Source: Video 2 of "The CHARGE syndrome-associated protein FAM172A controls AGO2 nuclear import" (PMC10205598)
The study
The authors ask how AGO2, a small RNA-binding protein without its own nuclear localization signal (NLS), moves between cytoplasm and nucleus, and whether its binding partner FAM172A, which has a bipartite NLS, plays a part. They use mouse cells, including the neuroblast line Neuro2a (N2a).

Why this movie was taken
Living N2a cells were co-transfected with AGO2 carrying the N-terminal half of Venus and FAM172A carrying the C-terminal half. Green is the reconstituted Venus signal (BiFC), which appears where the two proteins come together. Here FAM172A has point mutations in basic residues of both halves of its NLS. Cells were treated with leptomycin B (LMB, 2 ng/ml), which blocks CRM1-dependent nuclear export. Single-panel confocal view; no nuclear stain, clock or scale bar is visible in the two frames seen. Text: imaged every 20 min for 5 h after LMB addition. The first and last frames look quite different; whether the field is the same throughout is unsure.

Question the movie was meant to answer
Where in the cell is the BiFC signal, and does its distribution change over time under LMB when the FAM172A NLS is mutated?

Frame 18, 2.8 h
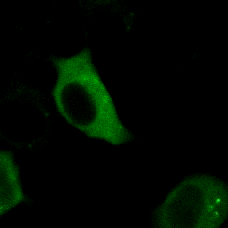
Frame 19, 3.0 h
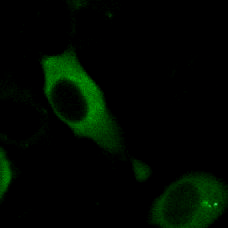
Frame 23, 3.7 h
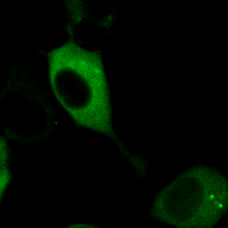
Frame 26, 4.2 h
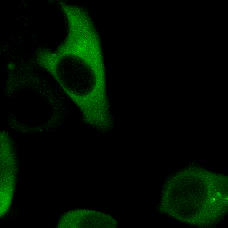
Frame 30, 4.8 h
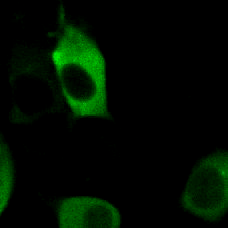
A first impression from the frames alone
Neighbouring cells with the same NLS-mutant pair hold two different steady nuclear levels: almost none, or a little under half of cytoplasm. Seen: the main cell's oval stays near-black, while the second cell's oval (2.8-5.0 h) and the late cell's oval (4.5-5.0 h) are dim but clearly lit, without obvious brightening. The brightest cell has the darkest nucleus, so overexpression leak does not explain the order. Known: BiFC is close to irreversible and large complexes diffuse poorly through pores. Inference: rounder cells may only add out-of-focus cytoplasm. Alternatively, a fixed nuclear pool could be inherited when the envelope reformed after mitosis, or AGO2 could carry the pair in through another partner in some cells. A plateau without growth under leptomycin B fits a one-time event or a balanced leak better than slow import.

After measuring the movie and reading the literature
Same NLS-mutant protein pair, unequal nuclear glow between cells
In one movie of cells carrying the same import-crippled protein pair, one bright cell keeps an almost black nucleus while two dimmer cells show nuclei at a bit under half of their cytoplasmic brightness, but without a focus series nobody can say whether the extra glow is really inside those nuclei.

The tests that would decide this finding are missing: no z-stack, DNA dye, cytoplasm-only reference or bleaching exists for these live runs. So what follows separates what is seen from what is guessed.

Seen: of three measurable cells carrying the AGO2-FAM172A pair with a broken nuclear localization signal, one has a near-black nucleus and two are dimly lit. Over the 18 distinct images (the 31 frames contain duplicates) the main cell's nuclear region is at 5-13% of its perinuclear cytoplasm; the second cell's at 41-47% in nine images; the late cell's at 43-47% in three. The background is clipped, so the gap is exaggerated; the paper's print of this field shows the main nucleus dark grey. Clipping cannot explain the order: at the last frame the main cell has the brightest cytoplasm and the darkest nucleus (118 and 15, against 57 and 26, and 86 and 37). 'Steady' holds for the second cell, whose small slope vanishes if a black level is assumed; the late cell was seen for half an hour only. With wild-type FAM172A the nucleus fills, 0.31 to 0.96.

Untested: cause. Out-of-focus cytoplasm would track the cytoplasm and look smooth, and the second cell does both. Against haze, its nuclear border is as sharp as the main cell's, and the main cell does not light up when it rounds: no correlation over 18 images, and 0.085 at its roundest. I now put ordinary residual spread slightly ahead of haze, about 45 to 40. A pool sealed in at mitosis is less likely but not excluded, since all cells brighten together. A limiting carrier that high expressers outrun meets three contrary facts: the late cell is brighter than the second at an equal ratio, a very dim left cell is dark, and in the phosphodead movie the dim cell is the dark one.

It repeats securely in 0 of 5 other movies opened; none has this mutant.

The paper already plots the main fact: the mutant averages log2 N:C near -1.5 to -1.35, flat for five hours. The lit cells sit just above that; the main cell is the extreme. Fig 3E prints the lit neighbours without comment, and mutant FAM172A still binds importins. Nearest outside work has nuclear AGO2 varying with AGO2 level, density or lamins. What is left is a real image difference in three cells, of modest interest.

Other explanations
1. Out-of-focus cytoplasm over or under the nucleus in B and C (about 40%). For: smooth interior, proportional to cytoplasm; B is rounder in projection (0.64-0.88, cut by the frame edge) than A (0.37-0.69); rounded V3 cell starts at 0.53. Against: sharp edges, and A does not brighten when it rounds; but projected shape is not height, so haze is not excluded. 2. One-time pool sealed in at mitosis (about 8%). No division seen. B's nuclear level grows 14% per h with its cytoplasm's 10% where a fixed pool should stay level; but A's cytoplasm grows 12% per h too, so a shared gain change would hide a fixed pool. 3. Limiting carrier, for example WT FAM172A dimerised with the mutant (about 6%): homodimers are shown, mutant-WT dimers are not; against it, C is brighter than B at an equal ratio, the very dim left cell is dark, and V5 has the opposite order. 4. Display or black level as sole cause of A versus B/C: under 3%, by rank reversal; it does exaggerate A. 5. Damaged envelope: about 2%.

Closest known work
Nearest: PMC10205598 (source, opened): same field, same low flat mean; left as new is only that neighbouring cells differ, 1 dark against 2 lit. PMC4525381 (opened): after AGO2 knockdown the remainder is preferentially nuclear; similar direction to A versus B/C, but endogenous protein in fixed cells. PMC10899759 (opened): AGO2 more nuclear at high cell density, a population shift. PMC11381323 (opened): Lamin A loss lets AGO2 into nuclei. PMC10127671 (opened): HBV core changes compartment at mitosis; same class of one-time event, opposite direction. No matching title or abstract for mutant BiFC pairs at unequal nuclear levels.

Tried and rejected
Display offset as sole cause: rejected by rank reversal for A versus B/C. Blurred nuclear border in B/C: not found. Roundness raising A's nuclear haze: no correlation over 18 images (the first attempt, a check, failed to outline A in 14 of 18 images and was discarded). Growth of B's ratio: vanishes with an assumed offset. Texture as proof of a nuclear pool: unclear; B's 0.046-0.112 exceeds shuffled pixels 0.023-0.036, but compression also correlates pixels and WT is mostly higher. V5 as a repeat: not accepted, order opposite. Fixed mitotic pool: not favoured, not excluded. Two discrete states: cannot be claimed from three cells.

